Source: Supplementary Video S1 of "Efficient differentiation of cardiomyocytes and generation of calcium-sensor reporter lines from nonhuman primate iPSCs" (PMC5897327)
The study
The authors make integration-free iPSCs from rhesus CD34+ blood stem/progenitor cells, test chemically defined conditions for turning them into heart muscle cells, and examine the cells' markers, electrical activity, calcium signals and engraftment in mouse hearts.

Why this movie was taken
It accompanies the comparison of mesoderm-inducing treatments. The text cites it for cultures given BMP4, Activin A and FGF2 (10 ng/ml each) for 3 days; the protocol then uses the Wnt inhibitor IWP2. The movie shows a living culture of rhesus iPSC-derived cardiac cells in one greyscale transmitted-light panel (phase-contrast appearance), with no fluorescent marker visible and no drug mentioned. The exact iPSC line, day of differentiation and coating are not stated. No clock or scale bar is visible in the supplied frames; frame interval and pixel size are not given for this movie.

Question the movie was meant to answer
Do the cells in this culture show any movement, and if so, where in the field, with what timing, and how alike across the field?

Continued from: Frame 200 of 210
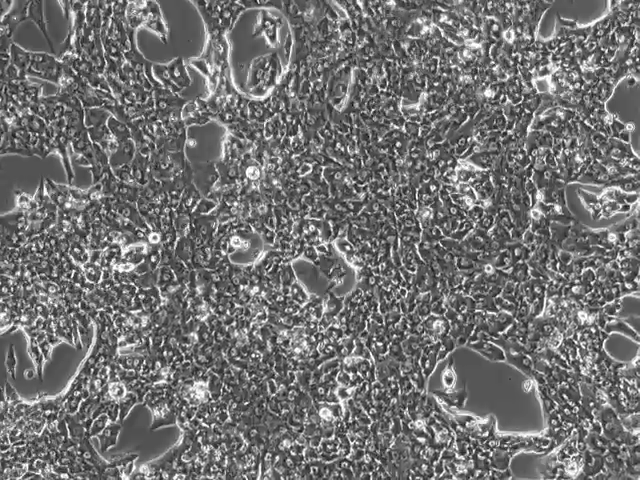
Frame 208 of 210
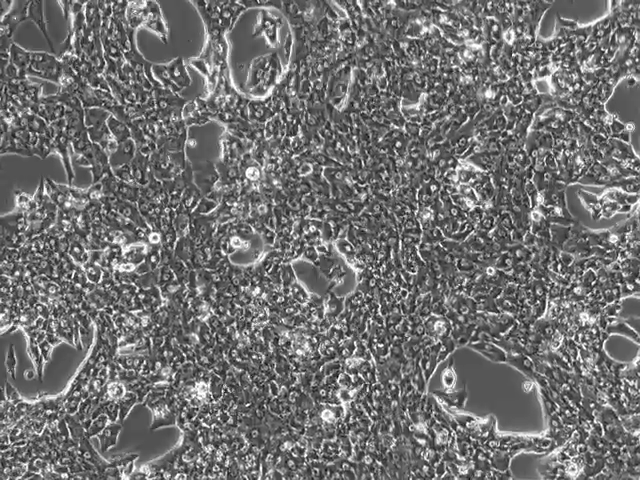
The sheet relaxes from the tenth beat, and the eleventh wave follows directly. The release passes the large-gap side at about frame 201, the centre at about frame 203 and the far corner at about frame 205. At frames 201–203 the square-edged gap is losing its straightened side, and it has its notch back by about frame 204, as its cardiomyocytes probably clear calcium and detach cross-bridges.

Tissue around the large gap moves again at frame 206. The small round cell between the central and large gaps is carried toward the large gap at frames 207–208, and at frame 208 the bright round cell near the square-edged gap just begins to follow. The new front is then about halfway across, and the square-edged gap is still in its resting shape.

This beat comes about 17 frames after the last, with scarcely any pause. The contraction before it lasted as long as usual, so the short cycle again reflects a shortened rest and an early pacemaker impulse.

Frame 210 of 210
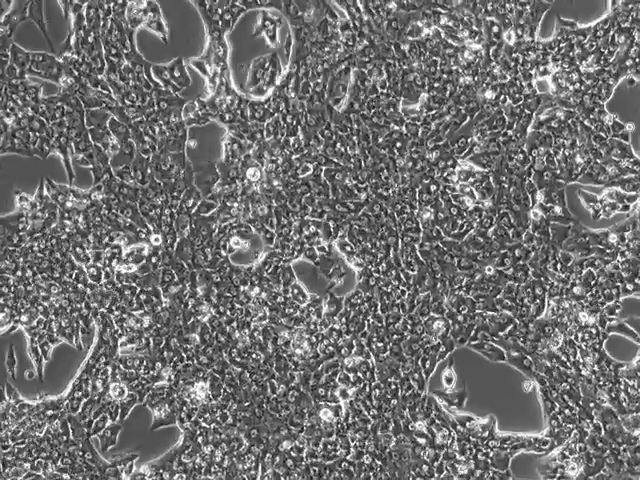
The movie ends with the eleventh contraction wave partway across the sheet. The bright round cell beside the square-edged gap is carried furthest toward the large-gap side at frame 209, and that gap's notched side begins to draw back at frame 209 and is straight by frame 210. The small round cell between the central and large gaps is already springing back as its neighbours shorten. The two sides approach each other because the same front reaches them at different times; the far corner has not finished its turn.

Over the whole movie the sheet beats eleven times, on average every 20 frames, with intervals from about 17 to 25. Every wave enters from the large-gap side, crosses in about five or six frames, and is followed about 10–11 frames later by relaxation in the same order. Nearly all intact tissue takes part.

Coupled cardiomyocytes driven by one dominant pacemaker, probably outside the field, explain this best. Rate per minute, voltage, calcium and the proportion of cardiac cells are not shown.

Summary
The rhesus iPSC-derived sheet beats rhythmically. Eleven contraction waves enter from the large-gap side, at about frames 5, 28, 45, 66, 82, 108, 129, 145, 170, 190 and 206. Each crosses the field in about five or six frames, past the central gaps and the square-edged gap to the diagonally opposite corner. Tissue ahead of the front is stretched and carries its round cells toward the large gap; then it shortens by about 1% in area and the round cells spring back. The square-edged gap's notched edge draws back into the sheet and stays straight while local cells remain contracted. Relaxation follows about 10–11 frames later in the same order, and the sheet returns to the same resting shape. The last wave is still crossing when the movie ends.

In cardiomyocytes generally, calcium release drives shortening and calcium removal lets the tissue recoil. The movie shows neither calcium nor sarcomeres, only the motion expected from them.

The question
Answered for movement, place and pattern. The cells move: more than 90% of sampled areas shift in every beat and at most about 5% during rests. Displacements are only a fraction of a cell width, largest in the intact sheet between the lower-left and large gaps, and smallest in cells or strands on bare ground. Those still features exclude stage movement.

The timing is rhythmic but uneven: intervals of about 17 to 25 frames, average 20. Image refreshes come every 24 frames and do not set this rhythm. No clock is shown, so beats per minute cannot be given. The field is well coordinated but not simultaneous: each place takes its turn in one repeated sequence. Opposing movements around the central gap are stages of one wave, not patches out of step. Conducted excitation through coupled cells is the best explanation. In human iPSC-cardiomyocyte sheets, spontaneous excitation also crosses in one direction, although the order of contraction need not match it (PMC7511828).

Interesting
First, beat intervals vary while the time from pull to relaxation hardly does, so the variation lies mainly in the resting phase. The measurement is secure within this movie; the likely cause is a pacemaker that fires early or late, but impulses failing to enter the sheet are possible. Beat rate variability is known in cardiac monolayers (PMC9541716). Longer timed recording with a voltage or calcium sensor, then regular pacing, would separate these.

Second, all eleven waves come from the same side. A dominant pacemaker outside the field is most likely, since the fastest cells can entrain their coupled neighbours; a re-entrant circuit fits less well with the uneven intervals but is not excluded. Wide-field optical mapping to find the source, with partial gap-junction block, would test this.

Third, the size of the movement differs several-fold between places although the wave passes through all of them. Firm attachment, stiffness, open edges or non-cardiac cells pulled along passively could each cause this. The difference is secure, its cause unknown. Staining the same field for troponin T, connexin-43 and stromal markers, with displacement mapped before and after blebbistatin, would distinguish active from passive regions.

